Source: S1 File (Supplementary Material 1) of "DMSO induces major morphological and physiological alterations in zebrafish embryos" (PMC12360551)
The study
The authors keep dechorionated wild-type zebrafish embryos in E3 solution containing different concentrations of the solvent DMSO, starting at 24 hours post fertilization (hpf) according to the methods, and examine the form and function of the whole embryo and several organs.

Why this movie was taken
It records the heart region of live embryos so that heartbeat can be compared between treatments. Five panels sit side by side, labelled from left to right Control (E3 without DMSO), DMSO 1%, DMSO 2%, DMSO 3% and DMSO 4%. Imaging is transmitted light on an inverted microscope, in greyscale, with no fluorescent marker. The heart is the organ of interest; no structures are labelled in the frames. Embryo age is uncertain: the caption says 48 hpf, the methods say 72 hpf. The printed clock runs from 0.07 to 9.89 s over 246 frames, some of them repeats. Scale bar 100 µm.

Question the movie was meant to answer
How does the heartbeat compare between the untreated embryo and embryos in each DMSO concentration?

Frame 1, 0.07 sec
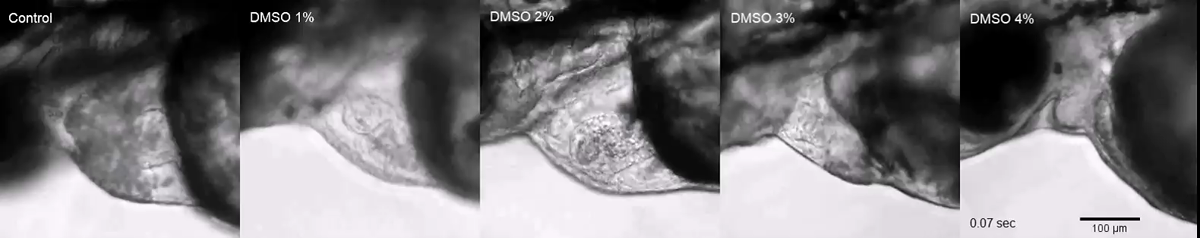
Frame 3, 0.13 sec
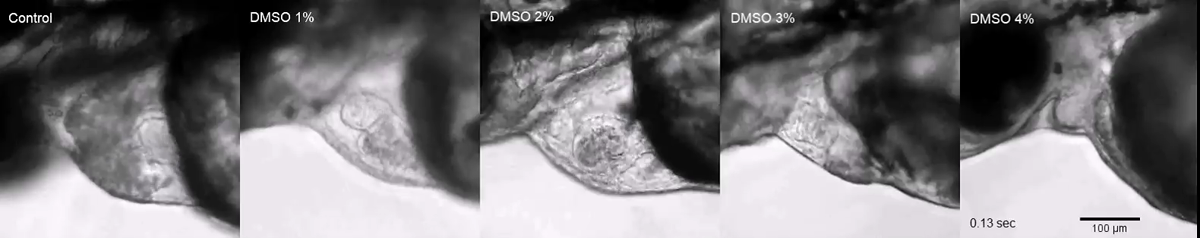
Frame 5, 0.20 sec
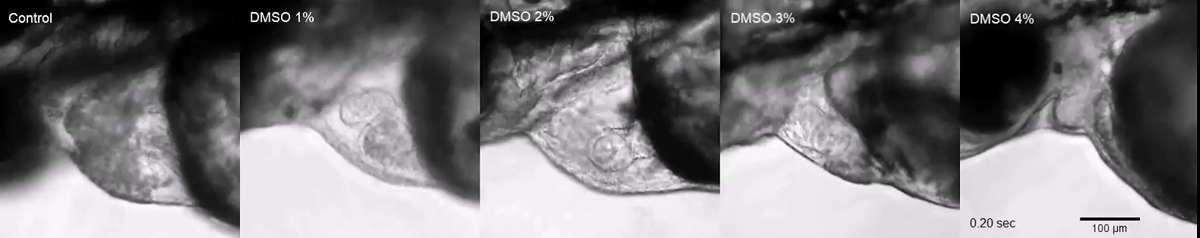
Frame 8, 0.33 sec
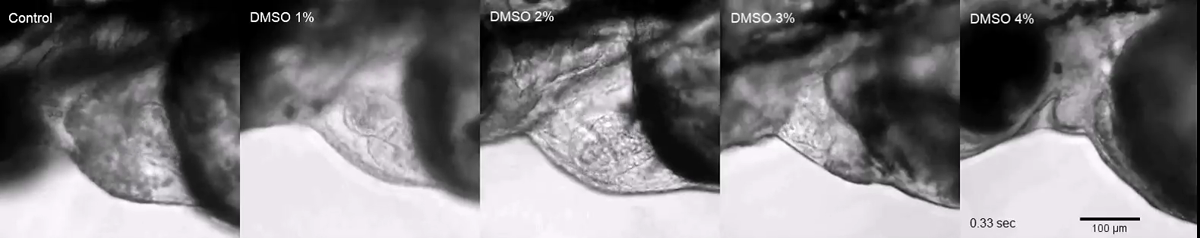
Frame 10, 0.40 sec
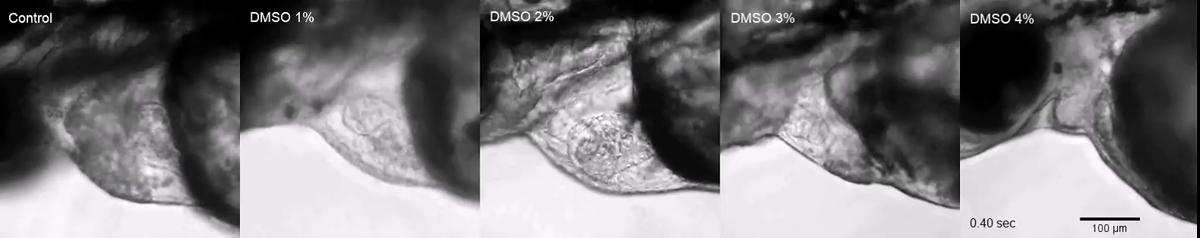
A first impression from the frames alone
A dark eye beside a thin, slow heart that resembles a much younger heart tube. Seen: the eye is a large dark body, while the heart region holds only a slim elongated sac with no clear pair of rounded chambers, twitching about 40 times per minute. Established knowledge: zebrafish hearts start at about 1 day as a simple tube with slow beats, then loop, form chambers and speed up. Exposure began at 24 hpf according to the methods. Inference: high DMSO may have stalled heart looping, chamber growth and pacemaker maturation while eye development went on, so the slow beat could be partly developmental and not only acute depression. Secondary stretching or collapse of a heart that had already formed would look similar.

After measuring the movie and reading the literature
Small, slow, chamberless-looking heart in 4% DMSO
In the one 4% DMSO embryo filmed, the only visibly beating tissue is a small spindle twitching about 40 times a minute, but the embryo's eye also looks undersized, so the picture does not show a heart that stalled while the eye grew normally.

First, what is missing: chamber markers, serial imaging, short late exposure and washout are needed to show a stalled heart, and none exists here. Every shape statement rests on one 4% embryo.

The slow beat is real. In the 4% panel a small spindle against the yolk twitches seven times, 40.5 per minute; the other four embryos beat at 119-172 per minute. The paper plots four 4% embryos, all slow, mean 49 against 159 in control.

The visible beating tissue is also the smallest of five panels on every measure I tried, but the size of the gap depends on the measure: about 16 times below control with an absolute threshold, 5-7 times with thresholds scaled to each panel. Three percent is intermediate. The yolk side is nearly black, so a chamber there would be missed. A phase test separates two alternating chambers in 1% DMSO and finds one group in 4%, but it also finds one group in the control, so it cannot count chambers.

The claimed contrast with the eye is not supported. The eye looks large because the close-up cuts it off. In two of two 4% pictures at 72 hpf it measures about 0.23 mm, against about 0.3 mm in siblings and 0.22 mm in a 48 hpf control. These are hand measurements. The eye lagged too, and the plotted yolk area is larger.

Delay alone may not be enough: normal hearts loop at 40-50 hpf, so an embryo at that eye size should not have a simple tube (inference from eye size). In five of seven beats the whole visible structure starts within one frame, which does not favour a peristaltic young tube; in two of seven, parts lag by one or two printed frames, which does not exclude a wave. The rate itself is near that of a 30 hpf tube, which favours the first reader.

My view is a mixed cause: general retardation with a small, slow heart, half likely; a selectively stalled tube, a compressed heart and a half-hidden heart are each still possible. Cause is untested.

Fig 3E prints this embryo; Fig 3F and Fig 2C report slow beat and smaller pericardium. In the text I read, looping, tube shape and delay are not discussed. Linear, slow hearts after 24 hpf exposure are known for berberine, and straight hearts for ethanol. DMSO studies I opened stop at 2-2.5%. At most this is a new case of a known kind.

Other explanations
1. Heart selectively stalled as a linear tube while the eye continues (first reader): 15%. For: slim body; 40/min near the 54/min of 30 hpf tubes; lags in 2 of 7 beats; eye pigmented. Against: eye about a quarter too small; 5 of 7 beats start everywhere in one frame, while young tubes are described as peristaltic.
2. Heart formed, then compressed or stretched: 15%. For: smaller pericardial area (Fig 2C), sac squeezed against yolk. Against: the 4% embryo already looks abnormal at 48 hpf; this is weak.
3. Larger heart partly hidden behind the yolk or out of focus: 15%. For: yolk side is nearly black, the moving wall faces it, and the single-phase result also occurs in the control. Against: spindle is sharp; no beat signal elsewhere, though that map is blind there.
4. Only acute, reversible slowing of a normal heart: 5%. Against: visible size is abnormal. No washout test.
Splice or drift artefact: rejected.

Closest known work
Nearest: PMC7566475 (opened). Berberine from 24 hpf gives no-loop/linear hearts and bradycardia (1.78 to 1.42 beats/s), later stretched hearts. Same exposure start and kind of outcome; different agent, milder slowing, markers used. Left as new: only that one 4% DMSO embryo looks similar; looping unproven.
PMC12360551 (source, opened): same embryo; bradycardia and smaller pericardium reported, shape not interpreted.
PMC5750563 (opened): ethanol gives smaller, aberrantly looped or straight hearts and delayed myocardial differentiation; exposure starts at 2-3 hpf.
PMC3474771 (opened): solvents; no DMSO heart phenotype listed up to 2.5%; 'elongated heart' listed for ethanol.
PMC8915880 (opened): DMSO to 2%, heart malformation 0 in all groups.
PMC3751826 (opened): normal stages; 54/min at 30 hpf, peristaltic tube 20-30 hpf, looping 40-50 hpf.
PMC3197495, PMC4164227: abstracts only.

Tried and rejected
Optical flow on the beat average gave implausible vectors (>100 px) and was discarded. Latency maps are limited by 40-80 ms frame gaps. My earlier statement that all parts start in one frame came from the beat average; beat by beat it holds in 5 of 7. My earlier 16-fold area ratio depended on an absolute threshold; relative thresholds give 5-7 fold. Phase grouping as a chamber counter failed in the control. Sub-pixel wall registration underestimates motion and was replaced by line profiles. A search for acute or washout DMSO effects on heart rate found nothing usable.

